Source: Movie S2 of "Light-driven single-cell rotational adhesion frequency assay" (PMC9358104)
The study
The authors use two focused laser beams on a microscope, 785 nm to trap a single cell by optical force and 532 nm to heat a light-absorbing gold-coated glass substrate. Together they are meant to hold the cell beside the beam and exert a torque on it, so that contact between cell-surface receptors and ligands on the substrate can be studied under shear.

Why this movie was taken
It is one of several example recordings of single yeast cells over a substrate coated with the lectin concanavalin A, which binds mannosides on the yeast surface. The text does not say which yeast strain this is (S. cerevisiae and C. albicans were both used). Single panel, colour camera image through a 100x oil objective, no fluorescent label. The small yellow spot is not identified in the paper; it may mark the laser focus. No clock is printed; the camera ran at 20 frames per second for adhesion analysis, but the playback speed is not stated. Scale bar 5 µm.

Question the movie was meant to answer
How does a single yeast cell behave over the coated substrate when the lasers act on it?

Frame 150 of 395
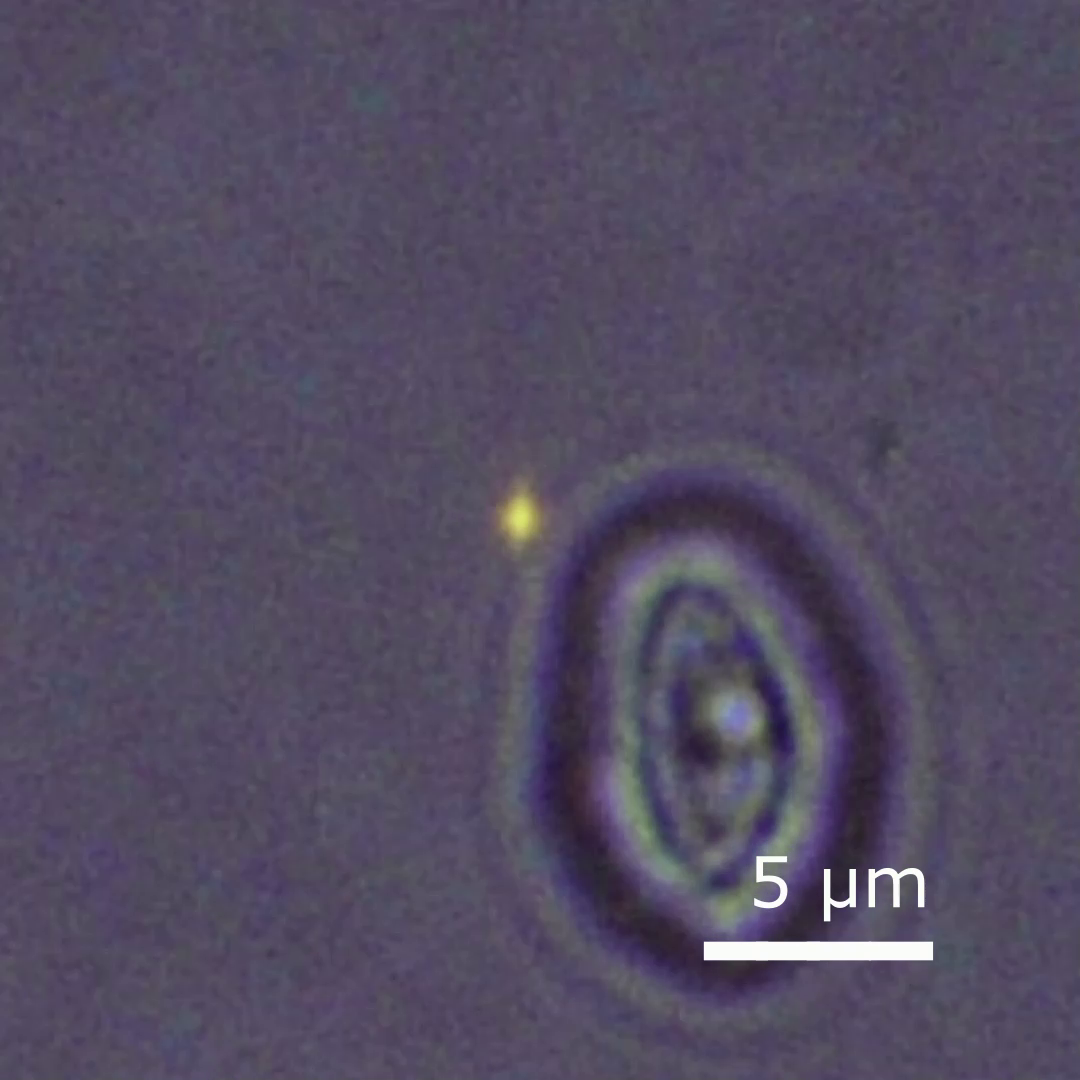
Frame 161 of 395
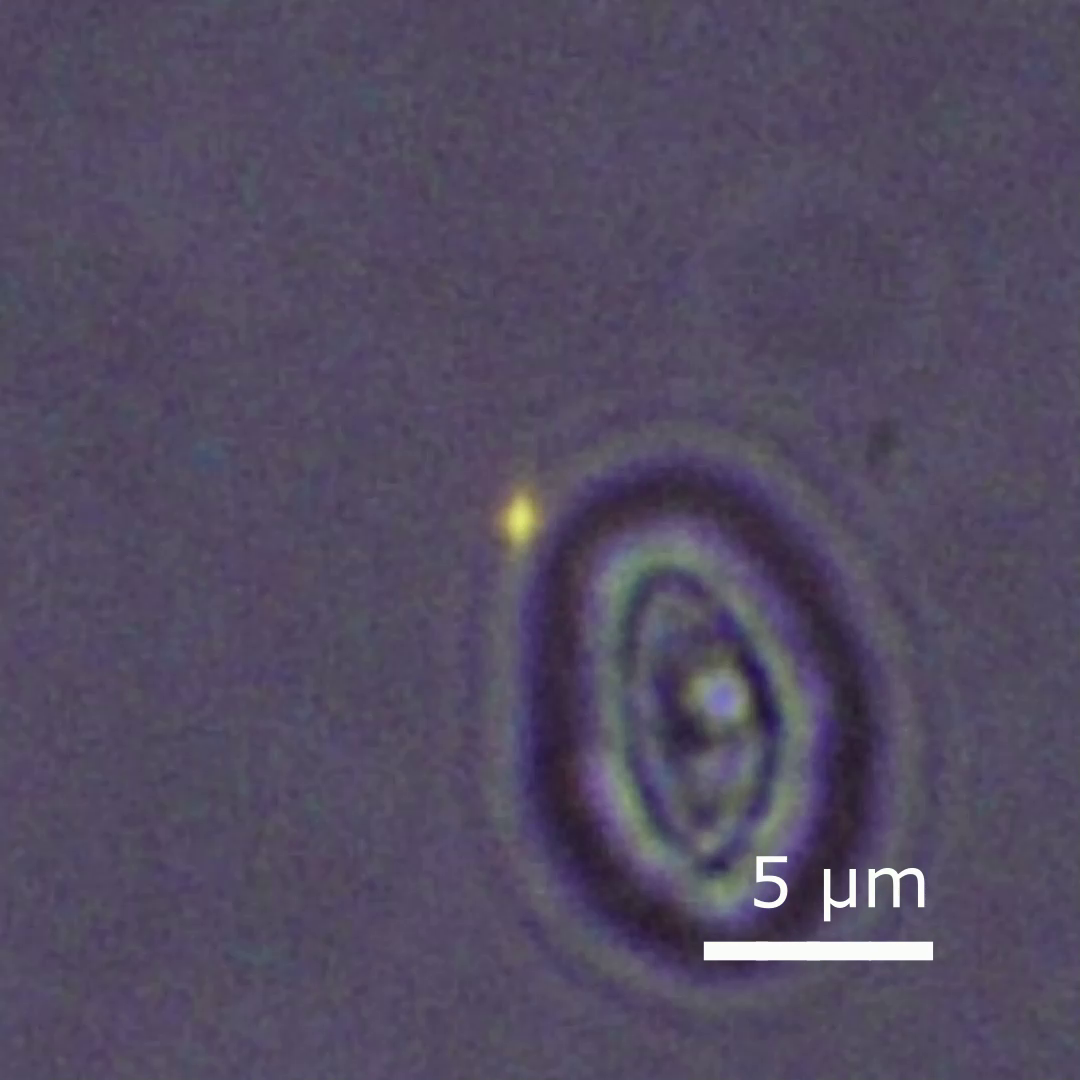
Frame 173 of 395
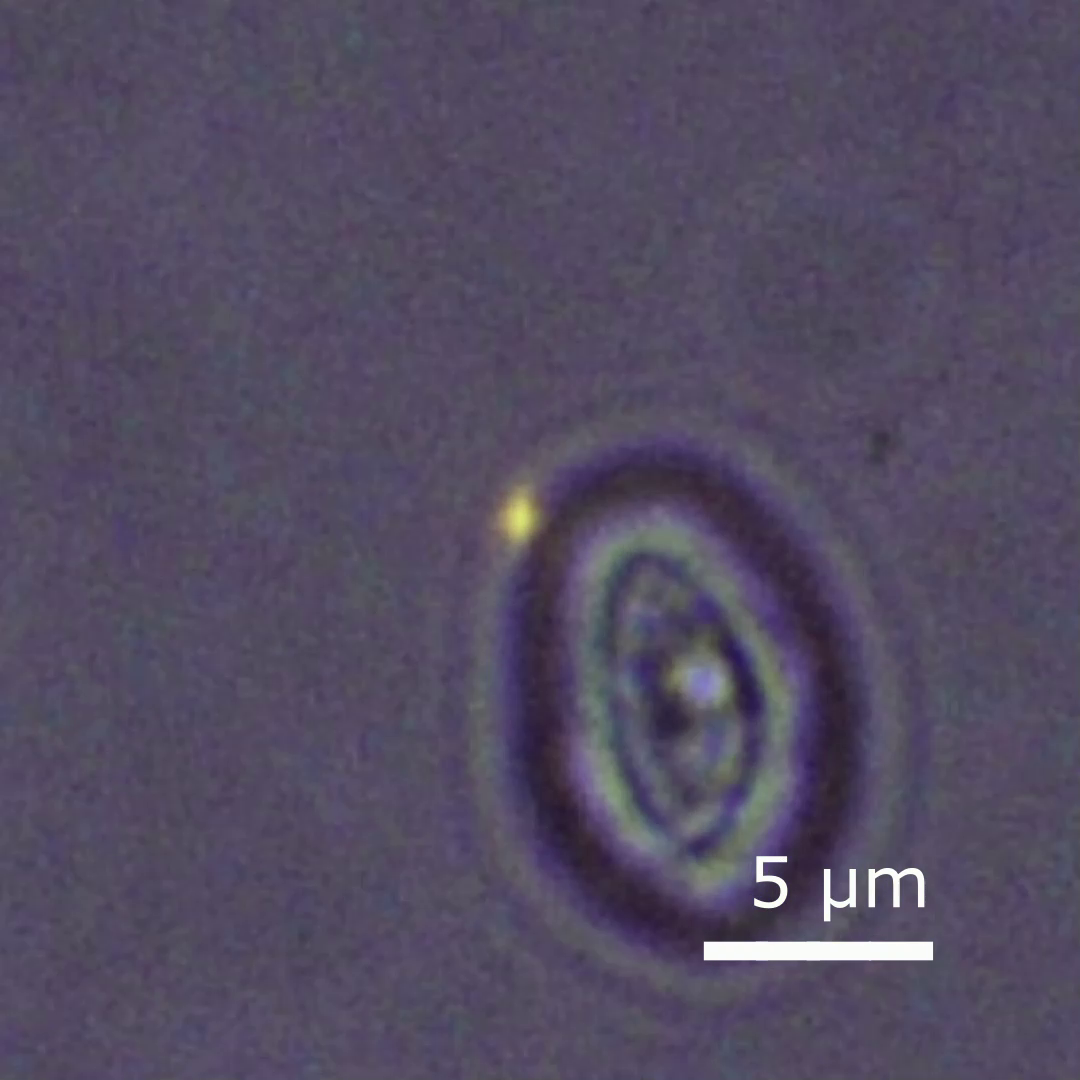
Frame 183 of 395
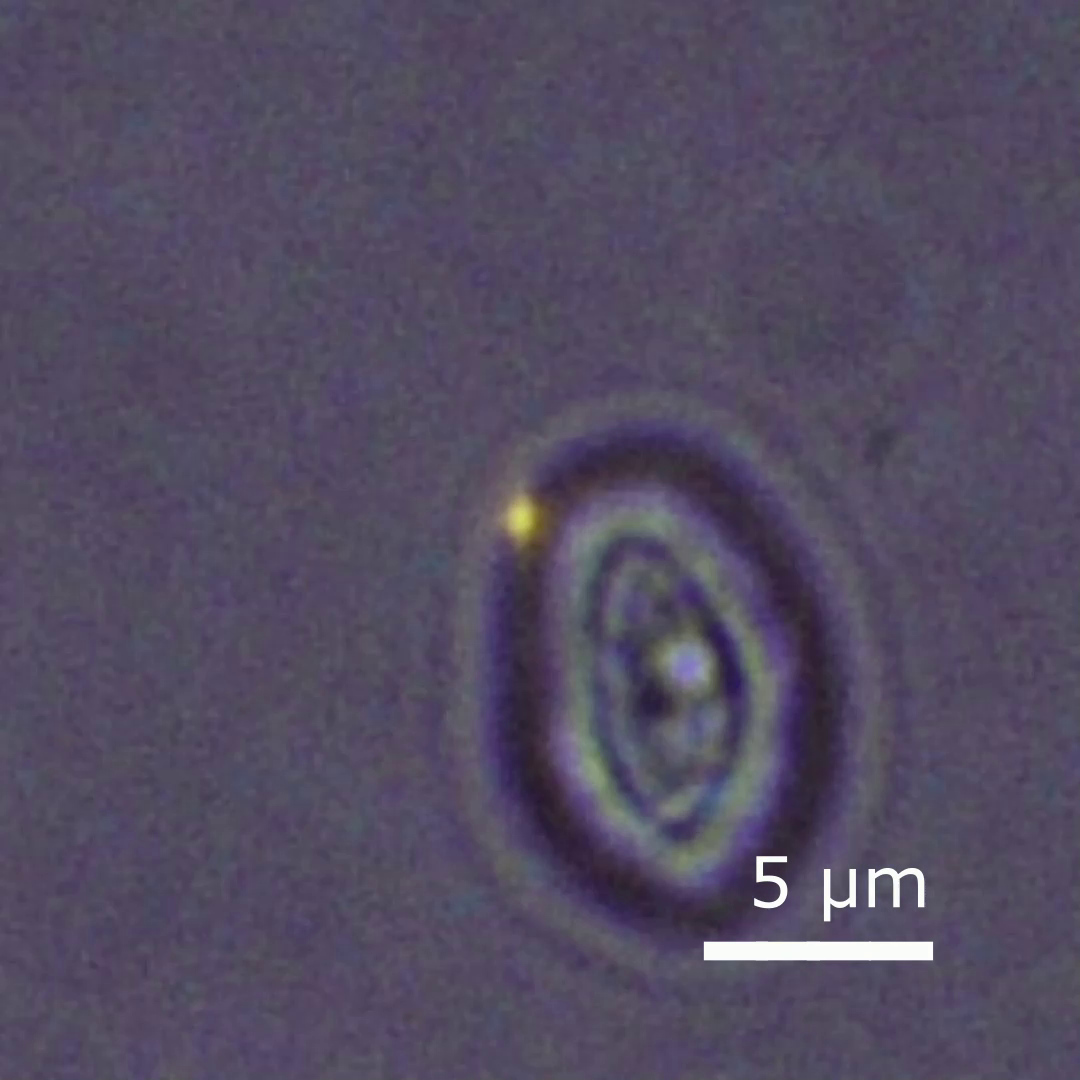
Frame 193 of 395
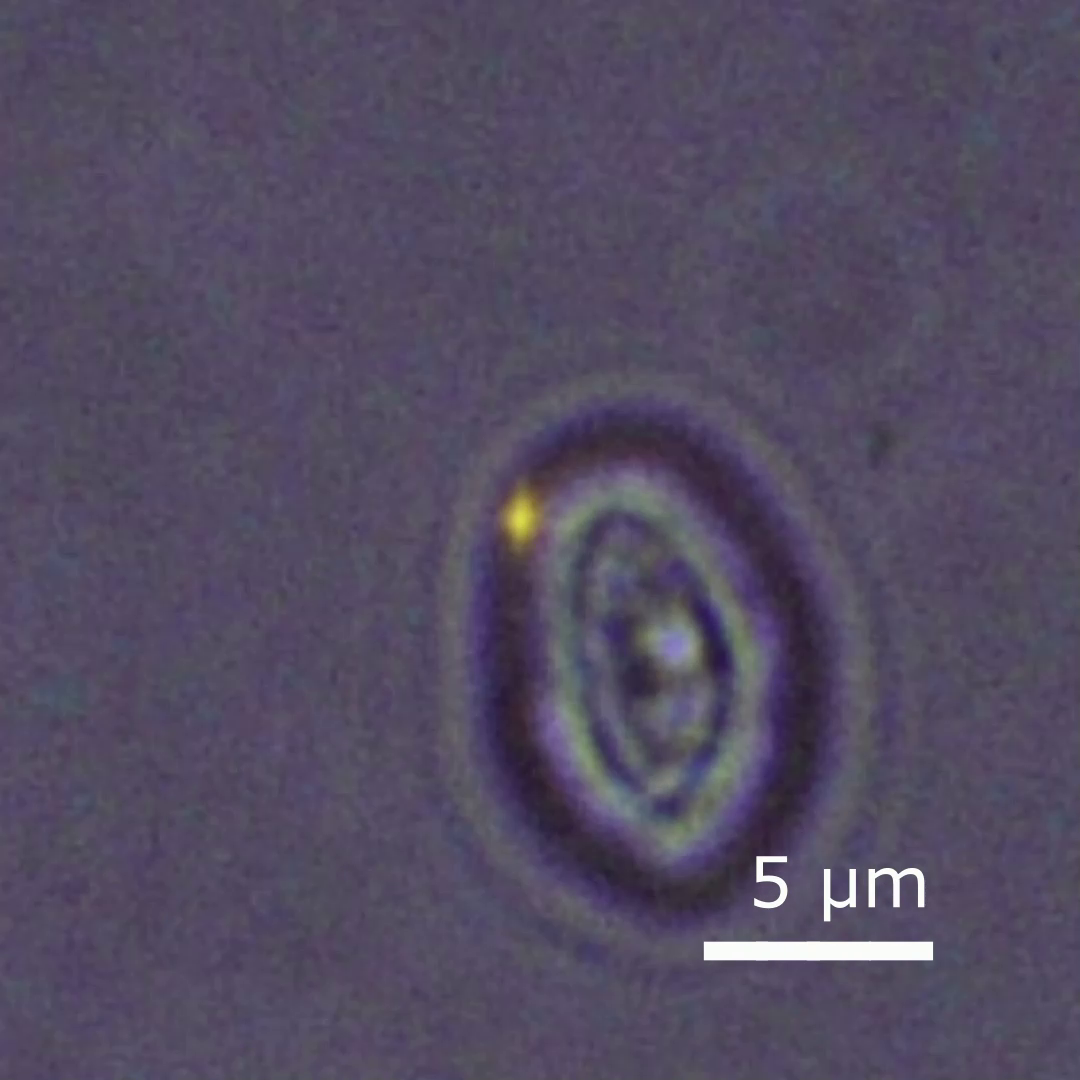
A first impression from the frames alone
Capture speed rises roughly as 1/distance: squared distance to the focus falls almost linearly. The centre-to-focus distances in the notes (6.4, 5.9, 5.4, 4.8, 4.2, 3.75, 3.2, 2.7, 2.1, 1.4, 0.8 µm at frames 150-221) give squared distances close to one straight line, about 0.57 µm² lost per frame. Speed times distance therefore stays near 0.28 µm² per frame. The notes called this only 'acceleration'. A tight optical trap has short range and should not give one smooth law from 6 µm to under 2 µm, with no visible step when the beam crosses the cell edge. A 1/r drift would suit a heat-linked inflow or thermal-gradient drift over the absorbing film, especially if heat spreads partly within the film; a point heat source in bulk would give a steeper fall-off. The mechanism is inference, and the distances are approximate and come from one cell.

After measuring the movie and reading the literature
Laser capture of yeast: no single distance law
A yeast cell does speed up as it drifts about 6 µm into a laser spot, but in three tracked cells a tidy "speed goes as one over distance" rule was not the best description of any whole approach, and what drives the motion was not tested.

What cannot be tested comes first. Both beams share one spot, no movie seen switches them separately, and cell height is unmeasured, so the force behind the motion is inference.

The movie shows a yeast cell drawn sideways over gold-coated glass until it sits on the laser spot. The first reader saw squared distance fall almost in a straight line and inferred a 1/distance, heat-driven drift.

For the chosen stretch the pixel claim holds. Outline fitting gives 6.3 µm falling to 0.8 µm over frames 150-221, squared distance falling 16.8 µm² per second, R² 0.991. Measured to the rest point, the best exponent is 1.0. The stage looks still.

Over the whole approach from 8.0 µm it does not. Speed times distance rises from about 5 to 10 µm²/s. A parabola fits the claimed stretch about as well, with one more parameter, so the straight line is a weak test; the bootstrapped exponent spans 0.7-2.5.

Two other movies show approaches. All three cells accelerate, and in all three squared distance falls 1.5-2.1 times faster once the spot is inside the outline. Pure 1/r is the best model in 0 of 3. What replaces it is not settled: a step near the cell edge wins in 1 of 3 (S4, with only five points inside), a smooth power law narrowly in S2, and 1/r² in S1, where speed does not rise at the edge itself. So my preferred blend, slow inflow plus a stronger pull on overlap, stays at about one in two, with a single steeper law the main rival.

The reader's wider point, that a focused trap alone should not reach this far, has support: the cell moves inward while its outline is 2-4 µm from a beam 0.6-1 µm wide in 2 of 3 cells, and the three arrive from different sides. I did not check stage stillness in S1 and S4. Heat-driven inflow is the paper's own stated attraction, and radial inflow over heated gold has been measured. Heat spreading in the film as the reason for 1/r is unsupported: the Methods call the thin annealed film's conductivity low.

One mismatch emerged. The paper puts trapped cells over 2 µm from the beam centre, yet these three rest at about 0.6-1.3 µm.

The paper reports no approach law in what I read; Figs 2 and 3 were opened, the supplement's images could not be. What is new is three approach curves, a modest footnote to a known mechanism.

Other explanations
1) Single steeper smooth inflow (n about 1.5-2), softened by finite cell size: about 0.3. For: smooth power-type laws are best in S1 (1/r²) and S2 (power law). The Methods call the annealed 4.5 nm film's conductivity low, against heat spreading in the film. Against: S2 inner n 0.85; S4 1/r² is its worst model (-57.5).

2) Single 1/r drift (the reader's reading): about 0.08. For: S2 frames 150-221 R² 0.991, flat v·r inside the outline; in S4 1/r (-63.9) is no worse than a free power law (-63.3). Against: best model in 0 of 3 whole approaches; v·r doubles in S2.

3) Optical trap alone: about 0.05. For: fast motion at overlap. Against: inward drift at outline gaps of 2-4 µm in 2 of 3 cells.

4) Stage motion or chamber flow: about 0.04. Against: fixed speck in S2; arrival from lower right, right and above; halt at the spot. Stage stillness was NOT checked in S1 and S4.

5) Changing height or tilt alters drag: about 0.03 as sole cause; untestable here. S2 outline size is nearly constant.

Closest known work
Nearest opened: PMC8813924 (Fränzl & Cichos 2022; passages), measured thermo-osmotic flow directed radially inward to a laser-heated spot on gold, fastest near the spot. Same: inflow toward the spot. Differs: nanoparticles, 50 nm film, no cell. Left as new: only the frame-by-frame approach curves of 3 yeast cells.
PMC7615027 (passages): hydro-thermophoretic trap, flow against thermophoresis; two hotspots, no approach law in passages read.
PMC13381599 (passages): optothermal rotation of yeast; no approach law in passages read.
PMC7644619 (abstract only): beads and Jurkat cells moved by laser-induced thermophoresis and convection; speed depends on power, size and height.
PMC9882580, PMC10189788 (abstracts only): reviews from the same group.
PMC9200276, PMC10391738: sought, not in the open collection.

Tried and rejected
Threshold segmentation failed where scale-bar text overlaps the cell. First ellipse script returned nothing. Template tracking of the speck locked on the halo (discarded); replaced by inspecting averaged crops. Distance to the rest point instead of the spot gives R² 0.993 and best n = 1.0 for frames 150-219, which favours the reader in that window. n = 3.0 for frames 150-183 has a range hitting both fit limits, unusable. Gaussian trap plus drift: lowest rms in S2 (0.087) and S1 (0.071), not lowest AIC. Not run: stage check in S1 and S4, full-rate S4, movies S5 and S6; the call budget was used up.

